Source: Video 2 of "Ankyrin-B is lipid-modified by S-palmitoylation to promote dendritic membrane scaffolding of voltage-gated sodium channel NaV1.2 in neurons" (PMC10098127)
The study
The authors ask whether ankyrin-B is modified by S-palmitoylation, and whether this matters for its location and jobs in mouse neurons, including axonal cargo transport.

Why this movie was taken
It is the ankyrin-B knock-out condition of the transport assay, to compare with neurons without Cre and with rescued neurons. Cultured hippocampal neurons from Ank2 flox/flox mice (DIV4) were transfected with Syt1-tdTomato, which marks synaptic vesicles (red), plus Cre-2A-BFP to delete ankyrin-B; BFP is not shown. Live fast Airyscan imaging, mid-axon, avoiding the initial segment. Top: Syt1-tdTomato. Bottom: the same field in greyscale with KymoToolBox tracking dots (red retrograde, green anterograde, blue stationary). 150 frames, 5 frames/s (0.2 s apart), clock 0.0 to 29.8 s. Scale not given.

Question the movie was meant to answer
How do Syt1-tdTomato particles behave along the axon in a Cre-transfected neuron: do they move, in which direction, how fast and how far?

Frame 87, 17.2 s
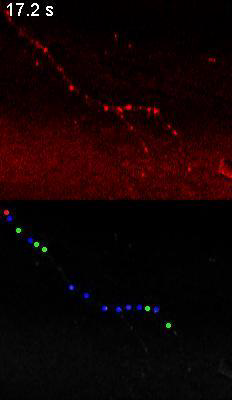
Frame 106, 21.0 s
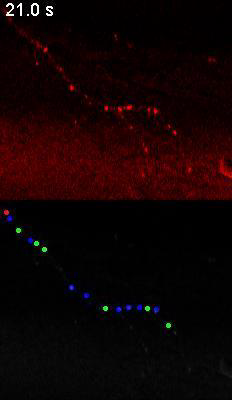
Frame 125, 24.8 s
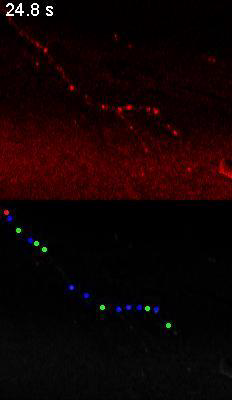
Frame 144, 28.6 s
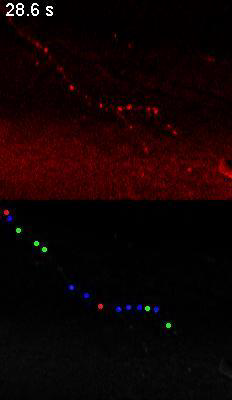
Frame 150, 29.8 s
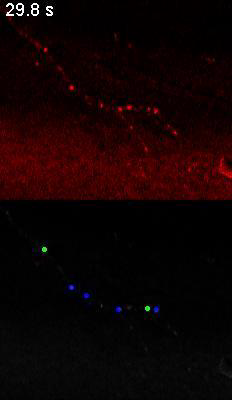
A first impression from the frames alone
One carrier creeps away from the fork for about 6 s, then stalls, while faint signal appears behind it. Seen: after small moves toward the fork and back, this punctum moves away from the fork from about 21.0 to 26.8 s, following the bend of the shaft, then holds. Neighbouring puncta hold still, so field drift is excluded. It gets smaller and dimmer, and small weak spots appear between it and the fork cluster from about frame 124. Established: processive kinesin or dynein runs are usually much faster and longer, and opposing motors or tethers can produce slow, reversible motion. Inference: the carrier could be in a motor tug-of-war or on an elastic anchor, or it could be pulling out of a larger membrane and leaving a tubule or fragments behind. Partial fission would explain movement, dimming and trailing signal together, but bleaching and sharpening artefacts could explain the last two.

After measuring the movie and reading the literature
Creeping synaptic-vesicle carrier leaves a dim remnant behind
In one axon lacking ankyrin-B, one bright packet of synaptic-vesicle protein crept roughly one and a half micrometres in six seconds, lost more light than its bleaching neighbours, and uncovered a single faint spot near where it had started, but the movie cannot tell whether that spot broke off or was already there.

What cannot be tested comes first. The movie starts too late and has one colour, so it cannot show whether the moving packet and the spot it leaves were ever one body, nor which motors moved it. Everything below is one carrier in one axon.

Synaptic-vesicle proteins travel along young axons in packets, often clumps of many vesicles. In this neuron, given Cre to remove ankyrin-B, most packets sit still. One, just before the fork, nudges toward the fork and back at 12-15 s, creeps 5.9 pixels away between 21.0 and 26.8 s and stops, while six of six neighbours stay put. With the figure's scale bar, conditional because that photo is stretched, this is about 1.4 µm at 0.23 µm/s.

The first reader's own test came out for a real loss. The carrier alone keeps 61% of its light, six of six neighbours 80-96%. Carrier plus start site keeps 79%, inside the neighbours' 75-86%. A two-spot fit puts 60% in the carrier and 20% in one remnant. Re-compressing artificial carriers does not create the remnant; the striped extra side spots are compression ringing. The paper's Figure 5A kymograph of this same axon shows the creep, the fading and a faint line at the start.

Against shedding: the remnant lies about one pixel off the old centre; a coarser kymograph measure missed it because the carrier was in its flank; and of four clean departures in the other movies only one, in Movie 3 with ankyrin-B restored, left a remnant. There a packet had arrived at a still punctum before leaving, and the authors draw crossing tracks. I therefore put shedding at about 50% and chance overlap at about 40%.

It is not a mark of ankyrin-B loss. Bright puncta creep in three of three other movies, and the control column of Figure 5A shows a carrier branching into a mover and a faint still line, both traced by the authors. Tug-of-war or an elastic anchor remains untested; there was no clear recoil, and the speed and run are of the order the paper reports for the knock-out.

Nearest paper opened: PMC7578807, where vesicle-protein puncta in hippocampal axons move intermittently, merge or split. What is left as new is one worked example with a light balance. Verdict: real, mostly plotted already, ordinary in kind. Unprocessed data with photo-marking of the punctum before departure would separate shedding from overlap.

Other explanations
1) Chance overlap of a mobile bright carrier with a dim still one: about 40%. FOR: same light balance; remnant offset about 1 px from the old centre; in Movie 3 a carrier arrives at a still punctum, waits, leaves at about 18 s and the authors draw two crossing tracks; most departures leave nothing. AGAINST: no arrival seen in the 21 s before departure, though it may predate the movie.
2) Membrane fission or a pulled tubule: about 10%, within the 50% above. FOR: elongation to 2.18 px in frames 124-127. AGAINST: two unresolved spots moving apart give the same elongation; no tubule is resolved.
3) Codec and bleaching only: under 5% for main remnant and dimming; likely for the striped side spots.
4) Focus change: about 5-10% as sole cause. Can dim the carrier; does not explain the remnant, and the spot narrows (1.66 to 1.57 px in the fit).
5) Tug-of-war or elastic anchor as the cause of slowness: not testable. No clear recoil in the 3 s hold, against a stretched tether. Speed is below the paper's knock-out mean (about 0.4 µm/s) but of the same order, with a similar run length (about 1.7 µm). In vitro, opposing motors act in pauses and do not slow runs.

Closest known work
Nearest: PMC7578807 (opened): VAMP2-mCherry puncta in cultured hippocampal axons 'moved intermittently, merged together or split'; recycling vesicles go in about 1 µm bouts. Same: splitting puncta and short moves. Differs: DIV12-16, ankyrin-B not altered. Left as new: only one worked example with a light balance in an Ank2-deleted axon.
PMC10098127 (source, opened): this carrier plotted; remnant visible, not discussed; a branching track drawn in the control.
PMC3512030 (opened): synaptophysin-GFP puncta split into smaller mobile packets, over minutes, GABA axons.
PMC6971973 (opened): EM of aggregates carrying SV proteins, DIV3-6.
PMC3103415 (opened): transport packets pause at shared sites.
PMC10662051 (opened): tug-of-war in pauses, in vitro.
Lorenzo et al. 2014: not located in the open collection (a check used a guessed id; search 30 did not find it).

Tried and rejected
Field drift (6 of 6 still puncta). Codec as source of the main remnant. Bottom grey panel as independent check: dot overlay and ringing. Kymograph measure of the remnant in this movie: 0.01, invalid because the flank holds the carrier, but reported. The same measure finds the visible Movie 3 remnant (0.38-0.49). Movie 4 as a second case: dropped, 0.13 and no local peak. Light balance before frame 91: clipping and crowding. 16-px block sums: agree broadly but include neighbours' light.

